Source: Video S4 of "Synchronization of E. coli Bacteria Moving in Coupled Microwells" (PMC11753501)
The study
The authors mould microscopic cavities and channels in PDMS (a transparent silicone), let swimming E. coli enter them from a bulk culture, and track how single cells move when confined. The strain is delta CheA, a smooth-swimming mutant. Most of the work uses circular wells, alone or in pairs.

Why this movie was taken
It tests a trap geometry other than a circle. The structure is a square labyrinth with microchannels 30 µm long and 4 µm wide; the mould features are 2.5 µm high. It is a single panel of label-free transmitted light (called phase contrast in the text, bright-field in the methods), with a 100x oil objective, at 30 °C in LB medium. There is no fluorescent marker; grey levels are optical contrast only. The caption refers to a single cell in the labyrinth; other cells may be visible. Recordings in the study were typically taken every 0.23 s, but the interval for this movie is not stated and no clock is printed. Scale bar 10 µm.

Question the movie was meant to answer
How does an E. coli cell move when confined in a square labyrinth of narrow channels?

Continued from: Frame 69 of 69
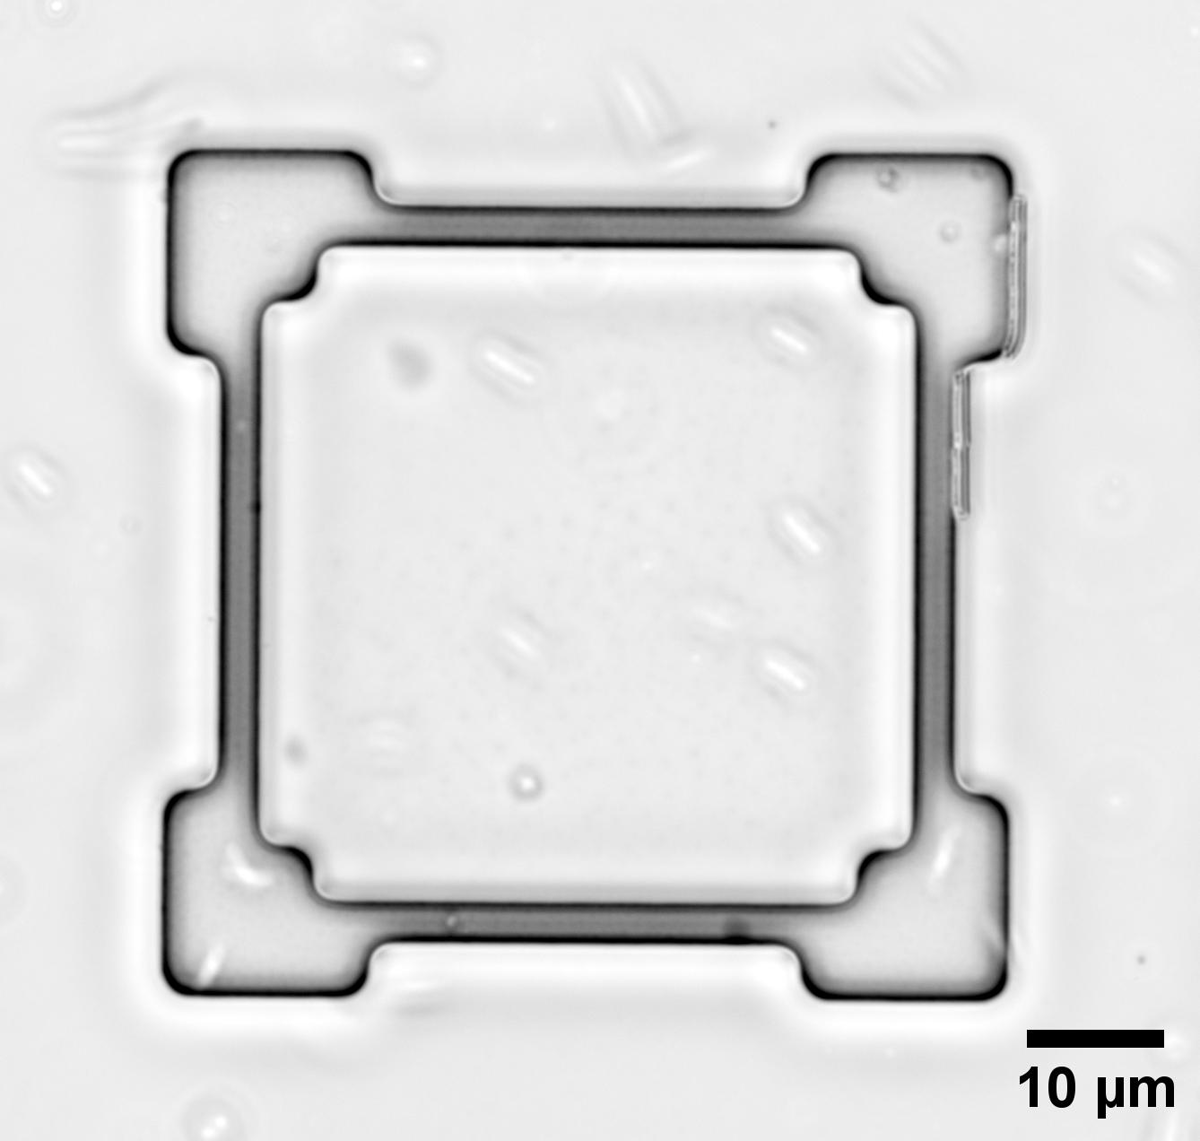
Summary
Smooth-swimming *E. coli* are driven by flagellar bundles that probably push continuously, so walls and surface-induced curvature do most of the steering. One slower cell made nearly a full clockwise lap. It entered the left channel at frame 10 and rounded the upper-left corner by 28. It turned into the right channel by 41, stalled at the lower-right corner around 50–53, and entered the lower channel by 57. At 69 it was turning toward the left channel. It usually advanced 3–4 µm per frame, so the lap took about 59 frames (roughly 14 s if the usual 0.23 s interval applies). It changed walls repeatedly and cut across chambers.

Other cells met walls head-on, slowed, pivoted and slid away (frames 3–10, 41–47, 49–57). Some travelled anticlockwise. Opposing cells probably passed in the left channel (frames 15–20) and clearly in the lower-left chamber (68–69); one earlier meeting could have been a reversal or an overhead crossing (1–5). Several rods crossed walls undeflected and stayed blurred, while others sharpened after crossing a wall or the island edge and then followed the channels (2–5, 14–20, 37–40, 57–62). The circuit is therefore probably open to fluid above.

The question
Partly answered. A confined cell moves lengthwise through each narrow channel, usually near a wall, leaves that wall at openings or corners, and turns into the next channel without a visible reversal. One cell shows this around almost the whole circuit (frames 10–69, especially 19–28, 37–41, 54–57 and 61–69). The direction is not fixed by the labyrinth, since other cells go anticlockwise (frames 1–3, 17–24, 60–69). In circular wells of the same study (Supplemental Video 5), wall-following cells likewise start out in both directions.

The movie cannot show how typical this is: only one cell was followed nearly all the way round, the lap is not quite closed, and unlabelled cells in or above the circuit confuse identities. Without a stated interval, absolute speeds are provisional. Bundles are invisible, so mechanisms remain inferred.

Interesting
1. The slower swimmer made right-hand turns at successive corners, sometimes starting away from the island (frame 37), and another cell looped rightward in the lower-left chamber (57–62). This could be the chiral circling known for non-tumbling *E. coli* near solid surfaces, whose sense depends on surface slip (PMC4438609), acting together with the geometry; circling under the ceiling would look left-handed from the same view. Confidence is low to moderate, since one cell dominates. Test: score many laps in both directions, track cell height, and compare floors of different slip.

2. Head-on cells stalled, then escaped by pivoting (frames 3–10, 49–54); one tipped nearly end-on (57–65). Steady thrust plus rotation about a pinned end could replace tumbling as an escape route. Elsewhere, jammed *E. coli* without motor switching reverse when the bundle rolls round the body (PMC7326100), and right-angled corners trap *E. coli* in meandering channels (PMC8092623). Confidence is moderate for the pivoting, low for its cause. Test: film labelled flagella, and compare stall times with tumbling wild type.

3. Several rods over the island kept position and orientation from frame 1 to 69, while a cluster outside the upper-left corner changed its fan-like arrangement, swinging around frames 12–16 and back around 62–64. They are probably attached cells, some with one end free and motors active, so a surface may capture swimmers. Confidence is moderate for attachment, low for motor activity. Test: flow washing, focal stacks, and a motor-paralysed mutant.

